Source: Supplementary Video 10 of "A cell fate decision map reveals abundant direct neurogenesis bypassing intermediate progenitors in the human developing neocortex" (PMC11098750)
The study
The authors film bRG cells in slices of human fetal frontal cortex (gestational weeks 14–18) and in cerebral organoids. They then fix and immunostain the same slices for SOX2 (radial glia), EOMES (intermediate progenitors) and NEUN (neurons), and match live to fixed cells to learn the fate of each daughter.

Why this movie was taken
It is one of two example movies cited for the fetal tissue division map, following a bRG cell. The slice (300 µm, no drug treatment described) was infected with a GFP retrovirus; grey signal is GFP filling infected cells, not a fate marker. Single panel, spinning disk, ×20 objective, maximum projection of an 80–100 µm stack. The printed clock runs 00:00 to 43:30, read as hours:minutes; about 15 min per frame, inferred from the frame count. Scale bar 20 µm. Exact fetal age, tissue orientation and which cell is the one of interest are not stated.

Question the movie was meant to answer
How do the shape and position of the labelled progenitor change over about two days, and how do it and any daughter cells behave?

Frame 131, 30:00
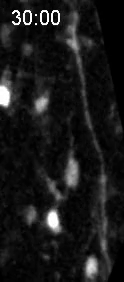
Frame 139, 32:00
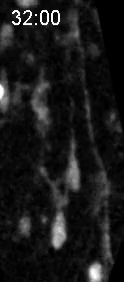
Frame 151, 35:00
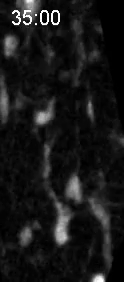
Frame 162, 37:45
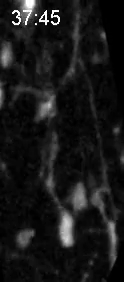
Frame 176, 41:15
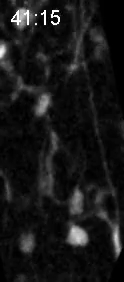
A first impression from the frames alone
A thin strand repeatedly links the two daughters 10-22 hours after division. The somata separated by 22:15, but a thin link between the sister and her sibling's base recurs. One arm of the V-shaped profile points to the sibling's base at 30:00-30:15. One limb of the fork reaches it at 31:30-32:00. A shoulder and strand appear at 36:45-38:00, a thin stub at 39:30 and a pointed apex at 42:00. The notes treat these as separate protrusions; their repeated alignment suggests preferred contact or a lasting tether. Established: sibling contact can carry Notch signalling, and cytokinetic remnants can persist. That either happens here is inference. Crowded overlapping fibres are the main alternative.

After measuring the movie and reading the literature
Brief thin strands between two sister brain progenitors
In one flattened movie of human fetal brain tissue, a thin strand crosses the gap between two sister stem cells in 22 of 74 frames, coming and going 10-22 hours after their birth, but whether the sisters truly touch or a neighbour's process merely overlaps cannot be told.

The tests that would decide this finding cannot be run here: the movie is a one-colour projection of 80-100 um with 4-5 um steps, so a strand that touches a cell cannot be told from one that crosses above it. The one other movie that could be tested showed no late strand (0 of 1), and it ends about 9 hours after division.

What is seen comes from one pair. The mother divides at 20:00 and her daughters part over the next hours. A strand stands clearly above background in 22 of 74 frames, in three clusters: 30:00-32:15, 35:15-39:15 and 41:45-42:15. The first is the most convincing, with 8 of 10 frames and 11-16 um of exposed strand; at 38:30-39:15 it is strongest, 4 of 4 frames. The reader's other points are weaker: at 36:45-38:00 and 42:00 only about 2-6 um is exposed, so blur matters, and the stub at 39:30 falls below threshold.

A lasting tether is not supported. Nothing is detected from 25:15 to 29:45, or for two to three hours between clusters. Video 1's real post-division tether breaks within about five hours. Against me, the score lost that tether while a faint thread was still visible, so a very thin one might be missed.

Preference for the sister is undecided. From the upper daughter, the sibling direction outranks most others in 131-142, but the sister's main arm points elsewhere. The upper daughter is joined to other objects at a similar rate (24 of 88). The sister is joined to others less often (12 of 162), and all but one of those are parts of the fork or its process, which speaks for the sibling; but the sibling is also nearer.

Ownership is the main problem. A fork begins on the sister, runs on from frame 143 towards an upper-left neighbour, then leaves the sister and hooks beside the upper daughter. Extended Data Fig. 5c is this same pair; its fixed image shows that process with the neighbour, and no strand between the daughters.

The paper scored both daughters as SOX2+ basal radial glia and reports that daughters without a process regrow one. My reading, which is inference, is a sister remodelling a new process in a crowded field, sometimes crossing or touching her sibling. Cause and any Notch signalling are untested. The nearest opened paper describes thin late links between cerebellar cells in mouse. The passages and figures of the source paper that I read do not mention this strand.

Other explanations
(1) Real, intermittent sister-sister contact by newly grown protrusions, about 17%. For: 131-140 and 165-168; direction rank 0.97 from the upper daughter; sister linked to sibling 22/74 against 12/162 to others, and nearly all those 12 are the fork itself or its process. Against: upper daughter linked to other objects 24/88, similar to the sibling rate; no z-data; no strand in the fixed pair; 0 of 1 other testable movies.
(2) Wholly a fibre or neighbour process overlapping in projection, about 13%. For: 80-100 um stack, 4-5 um z-steps, NA 0.45; neighbour process in the fixed image. Against: the early fork is continuous with the sister's apex, and the kymograph is dark between fork and neighbour in about frames 120-142.
(3) Persistent cytokinetic bridge, about 5%. Against: no detectable link in frames 112-130; Video 1's tether fades and breaks within about 5 h. For: the score fell to background in Video 1 at frame 44 while a faint thread was still visible by eye, so the score can miss thin tethers.
(4) Noise, compression or repeated frames: rejected for 131-140 and 165-168. Blur between close somata may explain part of 152-163 and 178-180.
Notch signalling: untested. Both daughters are scored bRG, so there is no scored fate difference for a signal to explain.

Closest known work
Nearest opened: PMC13298772 (passages), mouse cerebellar granule layer: cytokinetic bridges are distinguished from division-independent links between clonally and non-clonally related cells; one forms from two protrusions within 20 min. Same: thin late links between developing neural cells. Differs: tissue, species, markers, 3D morphology.
PMC11098750 (opened, source): same cell and movie, process regrowth by bRG daughters; no sister contact described.
PMC7159924 (opened, passages): mouse dentate gyrus, Dll1+ intermediate progenitors with branching processes contact dividing stem cells. Differs: cell type, not shown as sisters. It cites Nelson et al. 2013 on neocortex (PMC3716273, not opened).
PMC8995095 (opened, passages): lateral protrusions connecting neuroepithelial cells in chick, similar structures in human. Differs: apical endfeet.
PMC6997949 (abstract only): review of nanotubes, cytonemes, bridges.
Left as new, if real: intermittent late strand between two human bRG sisters, 1 pair. Not found in the six literature searches made.

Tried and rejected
Repeated frames or drift: only frames 1-11 repeat; one shift above 2 px, at frame 161.
Lasting tether: not supported, since 52 of 74 frames are unlinked, but the score missed a faint visible thread in Video 1, so very thin tethers are not excluded.
Rotation null: supports a sibling link in 131-142, weak in 149-163 and 174-185. Some control directions include the fork itself, which lowers the sister's rank.
Neighbour-link null: flawed. Of the sister's 12 non-sibling links, 8 are to blobs of the fork, 3 to the process at frames 161-163 and 1 to a separate left-hand cell; of the upper daughter's 24, 5 are fork blobs and 19 are right-hand objects along or near the bright fibre. Denominators carry the same contamination. Median gaps differ (sibling 14.0, sister-other 20.3, upper-other 16.0 px), so the sibling has a distance advantage. The result neither shows nor excludes a preference.
Video 1 automated score: worked at 4 frames only (38-44); later frames by eye.
Kymograph: at frame 143 about 14 um of process appears within one frame, so growth direction cannot be read; rapid growth or entry into focus are both possible.

